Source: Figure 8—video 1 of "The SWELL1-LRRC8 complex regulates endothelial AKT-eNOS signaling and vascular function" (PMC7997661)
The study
LRRC8A is part of a volume-regulated anion channel. The authors deplete it in cultured human endothelial cells and delete it from the endothelium of mice, then test cell signalling, responses to stretch and flow, blood pressure and retinal vessels.

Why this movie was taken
It compares the retinas of living, anaesthetised mice with dilated pupils. Left: WT (Lrrc8a fl/fl). Right: labelled eSWELL1 KO, the endothelium-targeted knock-out (CDH5-Cre;Lrrc8a fl/fl). Green is fluorescein, a dye injected into the abdomen that reaches the retinal vessels through the blood. The text cites the movie with mice raised on a high-fat high-sucrose diet (at least 10 months), but the caption does not state diet or sex. The methods give 30 frames per second for 30 s from the start of fluorescein infusion; the playback speed of this file is not stated, and no clock or scale bar is visible in the frames supplied.

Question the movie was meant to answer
How does fluorescein signal develop in the retinal vessels over time, and how do the vessels look, in each genotype?

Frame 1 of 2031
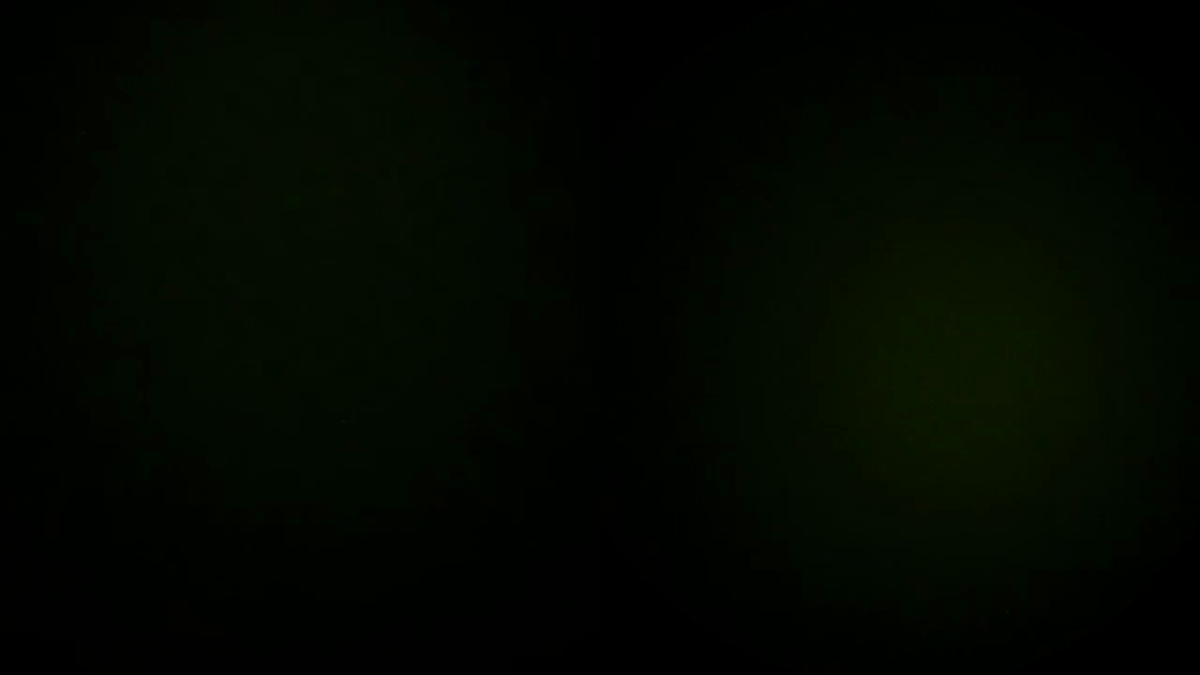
The two mouse retinas are not yet visibly carrying dye. Normally, blood enters at the optic disc, runs outward through radiating arteries, crosses the capillary beds and returns to the disc in veins. Retinal endothelial cells, sealed by tight junctions and supported by pericytes and glia, form the inner blood-retinal barrier, which holds most fluorescein inside the vessels. The choroid behind has leaky capillaries, but the retinal pigment epithelium blocks their dye from the retina.

Fluorescein injected into the abdomen must first cross the peritoneum into the blood, so its arrival reflects absorption and circulation as well as retinal flow. Once there, it should outline the perfused vessels, showing their calibre and course, and any escape through the wall. The comparison asks whether endothelium lacking LRRC8A, an essential subunit of the volume-regulated anion channel, maintains different vessels or filling.

At this moment neither the WT nor the knock-out retina shows a disc, an artery or a vein, even after ninefold brightening. The smooth residual glow is probably tissue autofluorescence and stray excitation light. It is stronger in the knock-out, but without vessel structure that more likely reflects illumination or eye alignment than leakage, and it sets an unequal baseline for later brightness comparisons.

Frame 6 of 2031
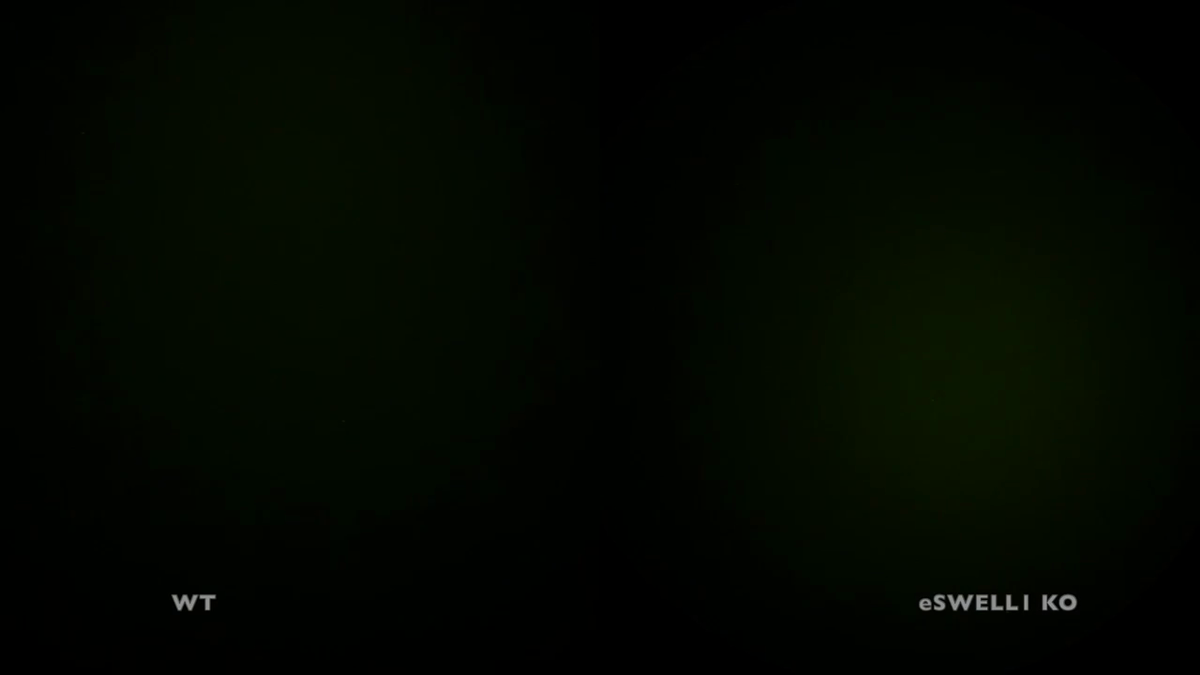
Neither retina has visibly begun to fill with fluorescein: the WT and the knock-out fundus both keep the same smooth, featureless glow, with no disc, artery or vein emerging. The only change is that the genotype labels have appeared, which says nothing about the tissue.

Five frames would be under a fifth of a second at the stated acquisition rate, if the file plays every frame in real time. That is about one or two heartbeats in an anaesthetised mouse, whereas dye placed in the abdomen must diffuse across the peritoneum into capillaries and then pass through the heart and lungs before it reaches the ophthalmic circulation. An unchanged retina is therefore expected in either genotype and does not test LRRC8A's role. The knock-out's stronger glow is also steady, which fits the earlier reading of an unequal baseline better than dye accumulating outside its vessels.

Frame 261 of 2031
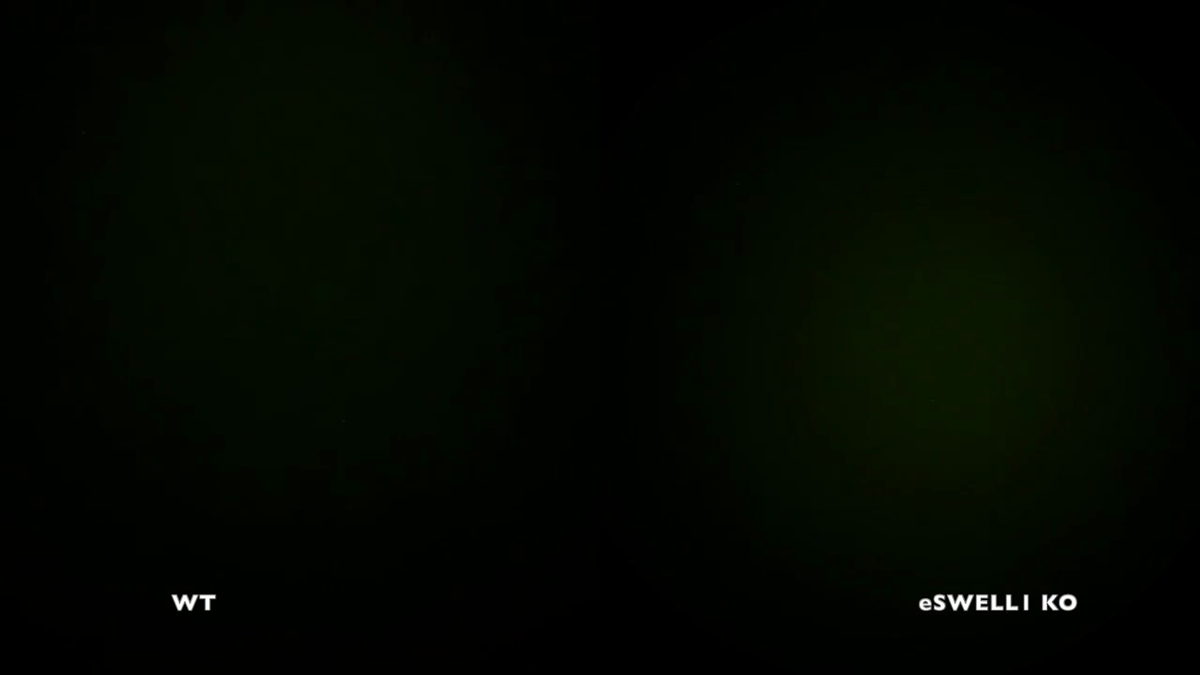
Neither retina shows a vessel yet, because too little fluorescein has reached the blood. For most of this interval the faint glow stays flat in WT and knock-out alike. Only in the last twenty frames or so does each optic disc rise barely above its baseline noise, so the first dye is probably just arriving in both animals at about the same time. Once in the bloodstream, a mouse's circulation would carry dye to the eye within seconds, so uptake from the abdomen is the likelier slow step.

This interval would last about 8.5 seconds at 30 frames per second, but the file's 2031 frames exceed the roughly 900 expected from a 30-second recording, so that conversion is uncertain. The knock-out's stronger glow stays diffuse without building up, which again favours an unequal baseline over leakage. Nothing yet separates the genotypes: without dye outlining the vessels, the retina reveals neither how they are perfused nor whether their endothelial barrier holds.

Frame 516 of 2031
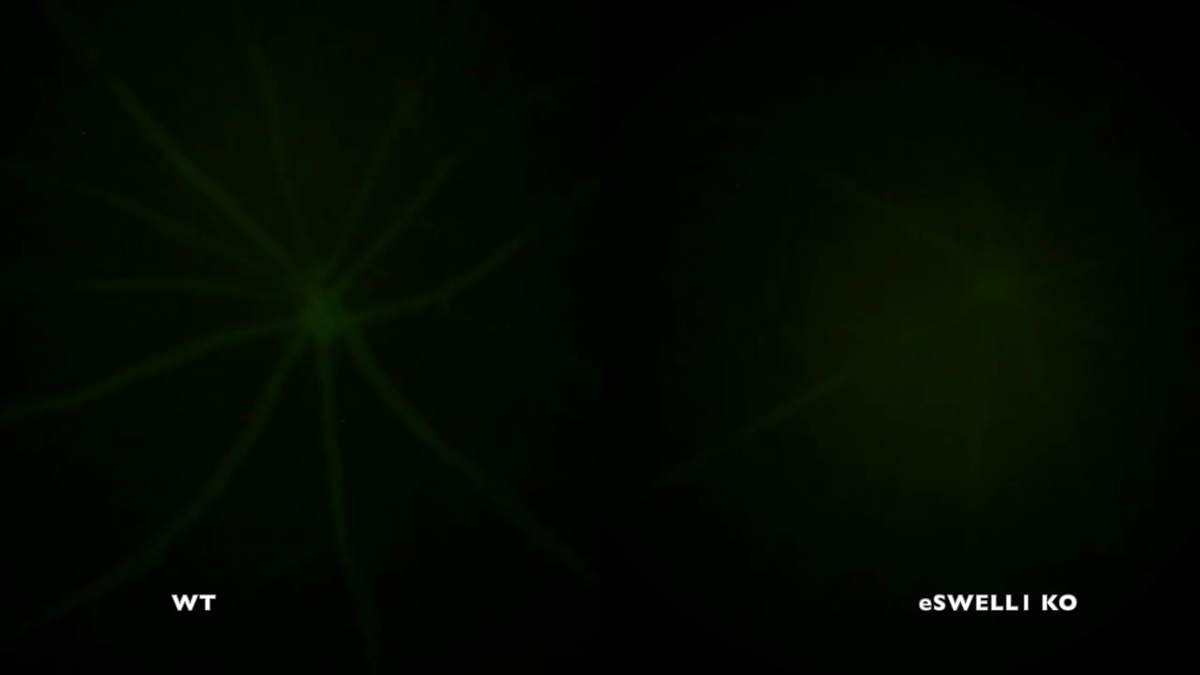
Fluorescein has now reached both retinal circulations, and it stays mainly inside the vessels. In WT the optic disc emerges first, then the radiating trunks brighten gradually along their length, until about ten are outlined against dark tissue. No sharp dye front runs outward and no separate venous phase follows. That fits slow peritoneal absorption: blood dye rises over many circulation times, so arteries and veins fill almost together and cannot be told apart here. After a rapid intravenous bolus in rats, by contrast, arteries, capillaries and veins fill in sequence (PMC4218721).

The knock-out disc and widest trunk begin to rise at nearly the same time as the WT's. They climb about half as steeply against a brighter haze, so the eye notices them later. Dye arrival is therefore not clearly delayed. The lower signal could reflect less dye absorbed, poorer focus, weaker illumination or reduced perfusion, and unknown start times limit any comparison. The knock-out haze is centred away from the disc and has not grown as dye arrived, which further supports a baseline difference over leakage.

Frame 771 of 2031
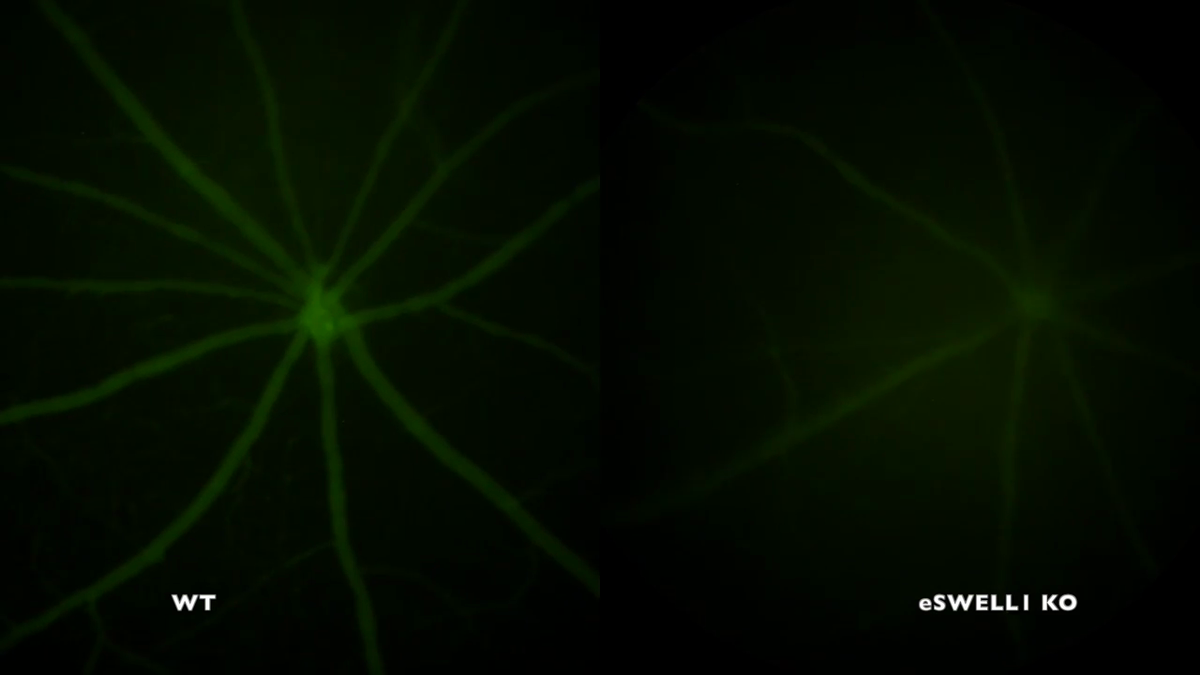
Fluorescein keeps building up in the blood of both mice, and the vessels still hold most of it. In WT the disc and all the trunks brighten together without a moving front, which supports slow abdominal uptake. Finer side branches now stand out, probably because their shorter dye columns have become detectable; this need not mean new flow or dilation. Trunk widths differ, and the wider ones may be veins, but filling order does not confirm this. Tissue between the trunks brightens only slightly, with no spreading leak.

The knock-out retina now shows more trunks and a side branch, so these vessels are perfused. Its dye signal is dimmer but has grown about fourfold over the interval, as in WT, so it is following the same rise rather than falling behind. One trunk bends noticeably, but a single curve does not establish abnormal tortuosity. The disc has shifted with the eye while the haze stayed roughly in place, strengthening the case for an optical origin over leakage. Uneven illumination and focus still prevent reading the dimmer vessels as reduced flow.

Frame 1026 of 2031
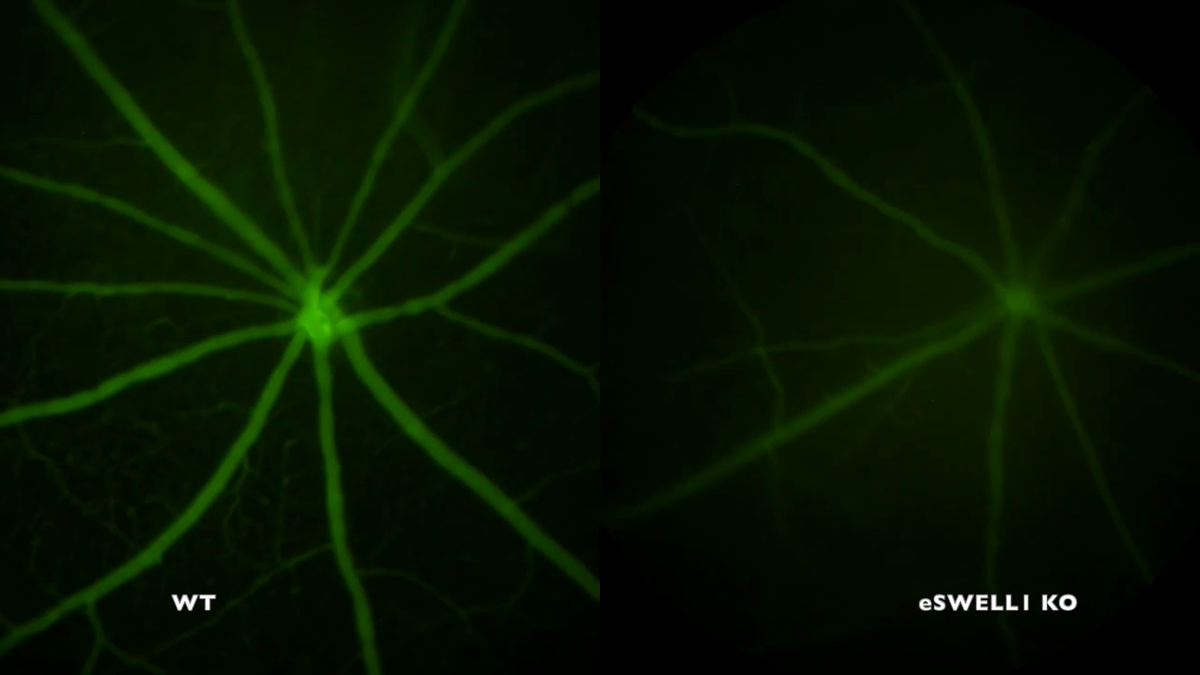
Fluorescein is still entering the blood faster than it is cleared, so both retinal circulations brighten steadily without a plateau. In WT, the disc and trunks rise together while trunk width stays nearly constant, so this is dye concentration rising, not dilation. Thin, winding vessels now emerge between the lower trunks. They are probably small arterioles, venules or larger capillaries, which hold too little dye to show earlier. Their restriction to one region probably reflects focus rather than patchy perfusion. The dye remains in discrete lines with no widening cloud, so no gross barrier leak is visible.

The knock-out retina follows the same course at lower signal: trunk signal roughly doubles in both eyes over the interval. Trunks on the far side of the disc and a thin trunk beside the widest one are now clear. The vessel I called a side branch appears to continue across both of these, so it may be a crossing vessel. The dim trunks therefore carry dye; earlier invisibility was not absence of vessels. Matching growth at unequal brightness points to a difference in scale, which need not come from flow.

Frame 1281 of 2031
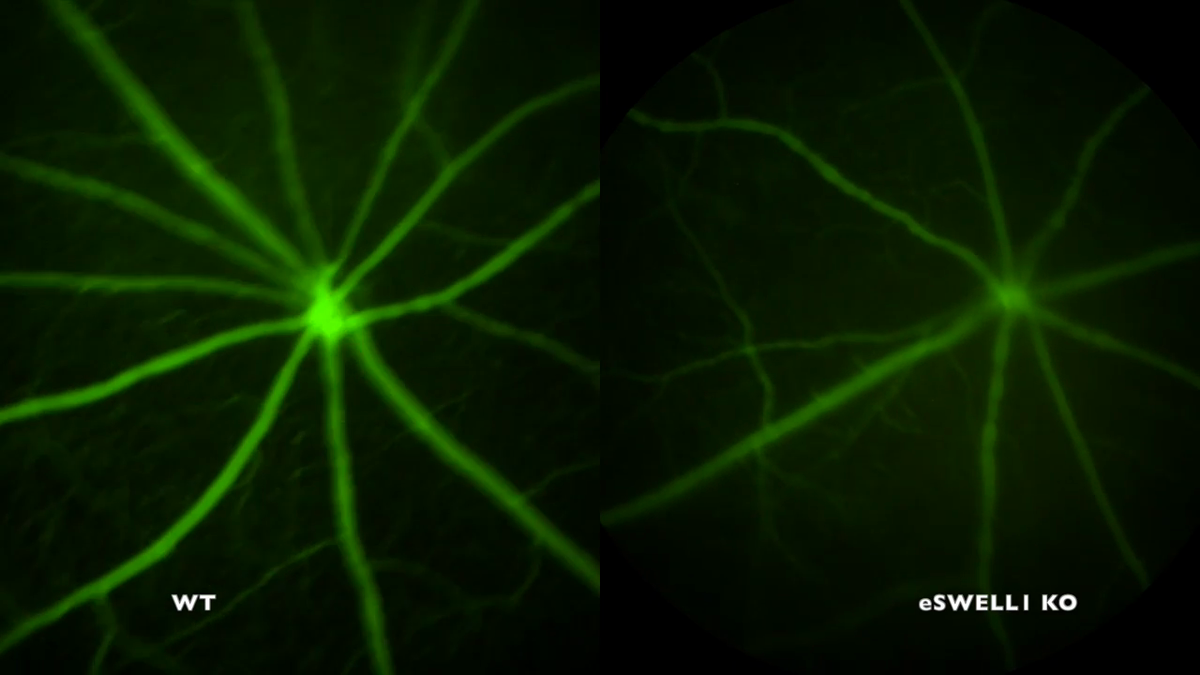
Fluorescein is still accumulating in both circulations and stays largely within the vessels. In WT, the disc and trunks brighten gradually, still without a dye front. In the last frame, the WT eye jumps: trunks lying across the movement abruptly look broader and softer and many fine vessels smear away, while trunks lying along the movement stay crisp. Vessel walls could not dilate, nor dye escape, within a few frames and by orientation, so this is motion blur. The same eye makes short excursions of this kind repeatedly, about every 20 frames, possibly with breathing.

The knock-out network is becoming much more legible through rising dye, since its trunks are no sharper than before. Small, winding branches now appear beside the widest trunk, and the long crossing vessel can be followed further, so these vessels carry dye too. The bent trunk has slightly uneven edges, possibly reflecting real calibre variation, but WT trunks also undulate. No spreading cloud forms around knock-out vessels, so a gross barrier failure is not evident. The remaining dimness still cannot be equated with reduced flow.

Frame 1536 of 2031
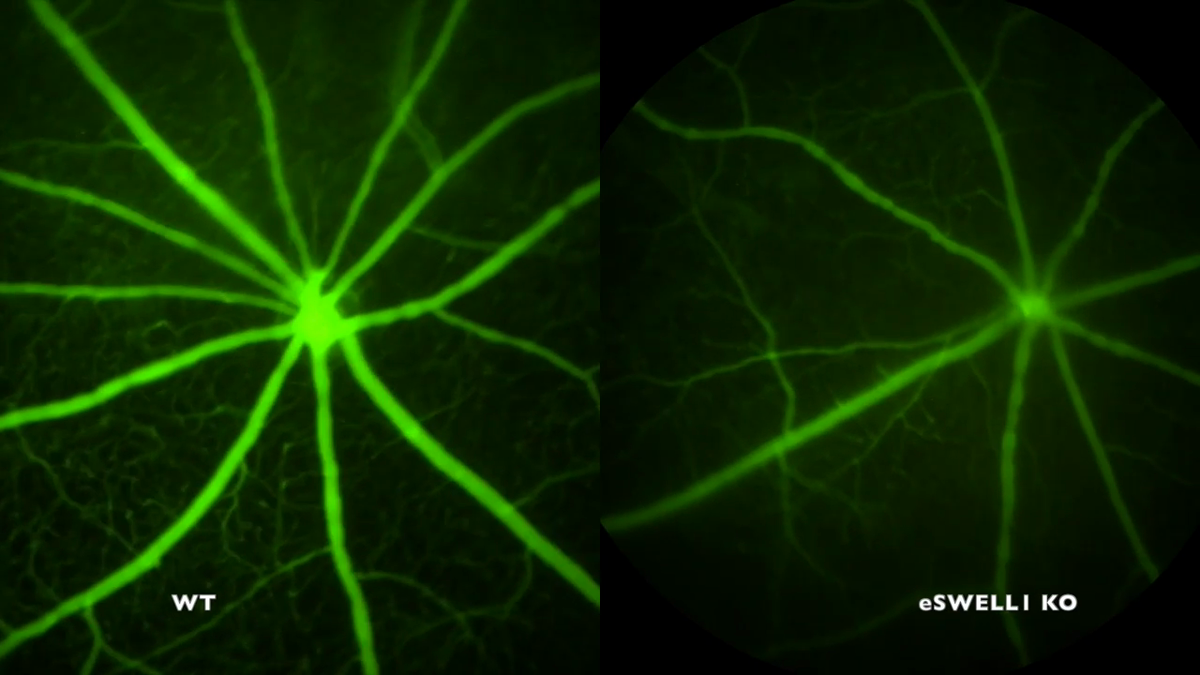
Fluorescein is still accumulating in both circulations, and in WT it now reveals blood carried at near-capillary scale. Between the lower WT trunks, thin vessels join into a winding mesh with small loops, probably part of the superficial capillary bed and its feeding and draining branches. The trunks blurred at the start regain their former width within a few frames, and later blurs are equally brief, as expected of a moving eye. The brightening disc looks larger, probably because overlapping vessels saturate the signal. Faint haze between the upper WT trunks rises in proportion to the vessels; unresolved capillaries or out-of-focus dye fit this better than accumulating leakage, but slight leakage cannot be excluded.

The knock-out vessels blur for about 40 frames. First the widest trunk broadens while the bent one stays crisp; after a sharp moment, the pattern reverses. The disc does not streak, so focus is probably passing through an astigmatic eye. Vessels then look finer than before, and the widest trunk shows many short, twisting branches. Uneven edges persist on several trunks, making real contour irregularity more plausible. WT trunks undulate mildly too. A comparable mesh is not evident, but lower signal prevents calling this capillary loss.

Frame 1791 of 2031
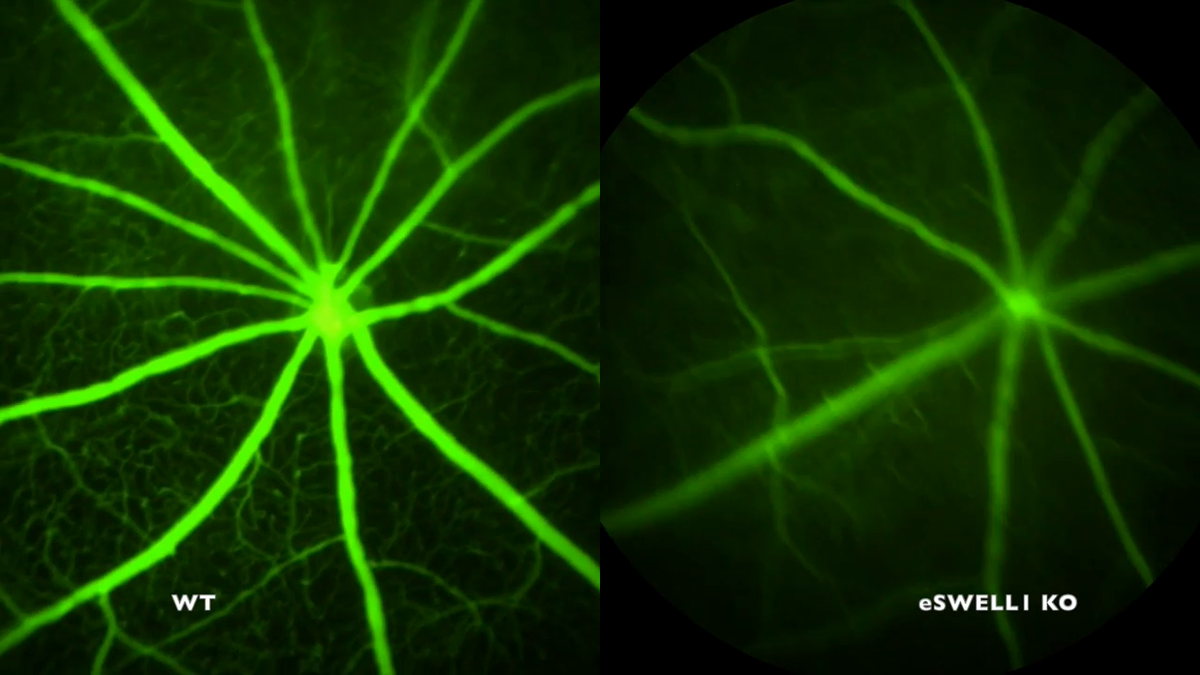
Fluorescein is still rising in the blood, and WT capillary-scale perfusion can now be followed over more of the retina. The lower mesh joins into more continuous small loops, and similar fine vessels appear between the side trunks and closer to the disc. This wider coverage supports the earlier view that focus and dye concentration, not patchy flow, had hidden them. The thinner WT trunks brighten by about 40 percent with no change in width, while the wider ones reach signal saturation and begin to look slightly broader. Dark gaps persist within the mesh, so gross leakage remains unlikely.

The knock-out trunks brighten by a similar proportion. Through most of the interval, the short, twisting branches and uneven trunk edges persist in the same places, favouring stable anatomy over transient constriction. Near the end, trunks running one way stay crisp while those crossing that direction broaden, and the twisting branches become parallel streaks. This directional blur lasts only a few frames during an eye excursion, which points to motion rather than dilation, dye escape or a lasting change of focus. It makes this last view unsuitable for judging knock-out calibre, tortuosity or capillary density.

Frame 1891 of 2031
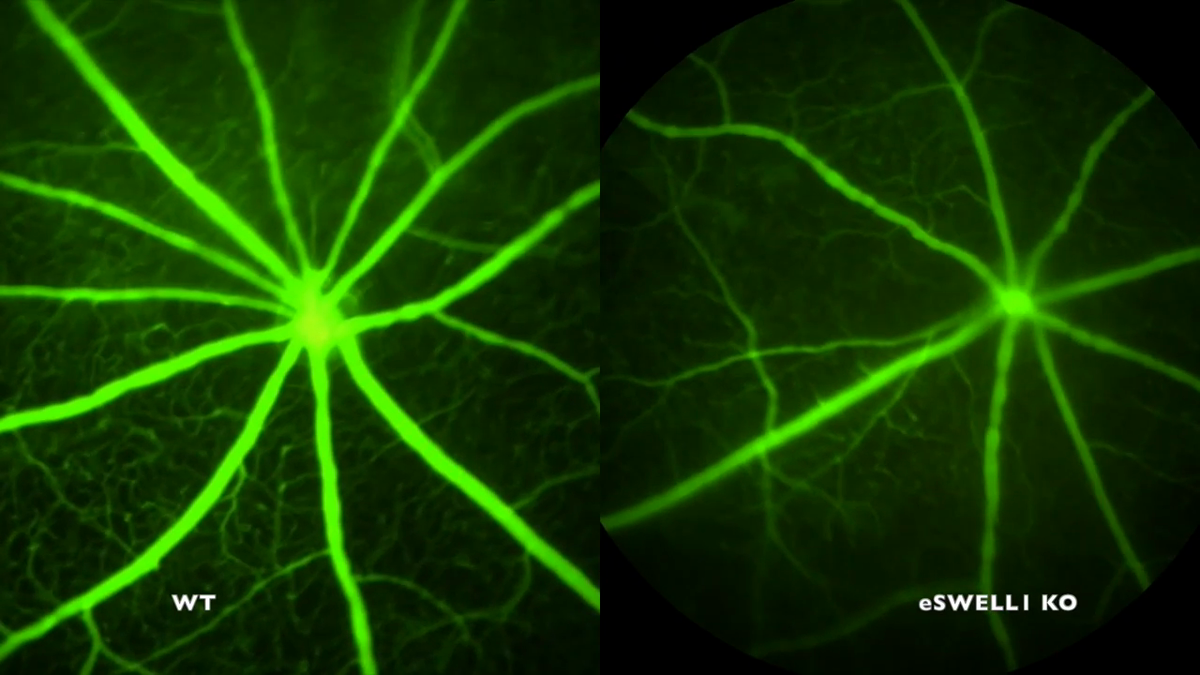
The knock-out's small vessels are clearly perfused: its blurred trunks recover their edges early in the interval, and fine branches reappear in several parts of the retina. Short, twisting branches again flank the widest trunk, and others now show beside the bent trunk and across the upper trunk. Such a rapid return in the same places confirms that the preceding broadening was optical, not dilation or leakage. Uneven, slightly beaded edges also return along the bent trunk and a lower trunk, so they are probably stable features of the wall or blood column. Whether loss of LRRC8A caused them cannot be settled from one eye, especially as WT trunks undulate too.

Blood dye is still rising in both animals: most knock-out trunks gain about a sixth in signal, and the thinner WT trunks about a tenth. The WT disc and wide trunks cannot report this because they are saturated, which also makes them look broader than they are. The WT fine mesh persists, and the eye sways back and forth, possibly with breathing. The knock-out still shows sparser fine vessels, but lower signal and possibly different magnification prevent calling this capillary loss. Neither retina develops a spreading leak.

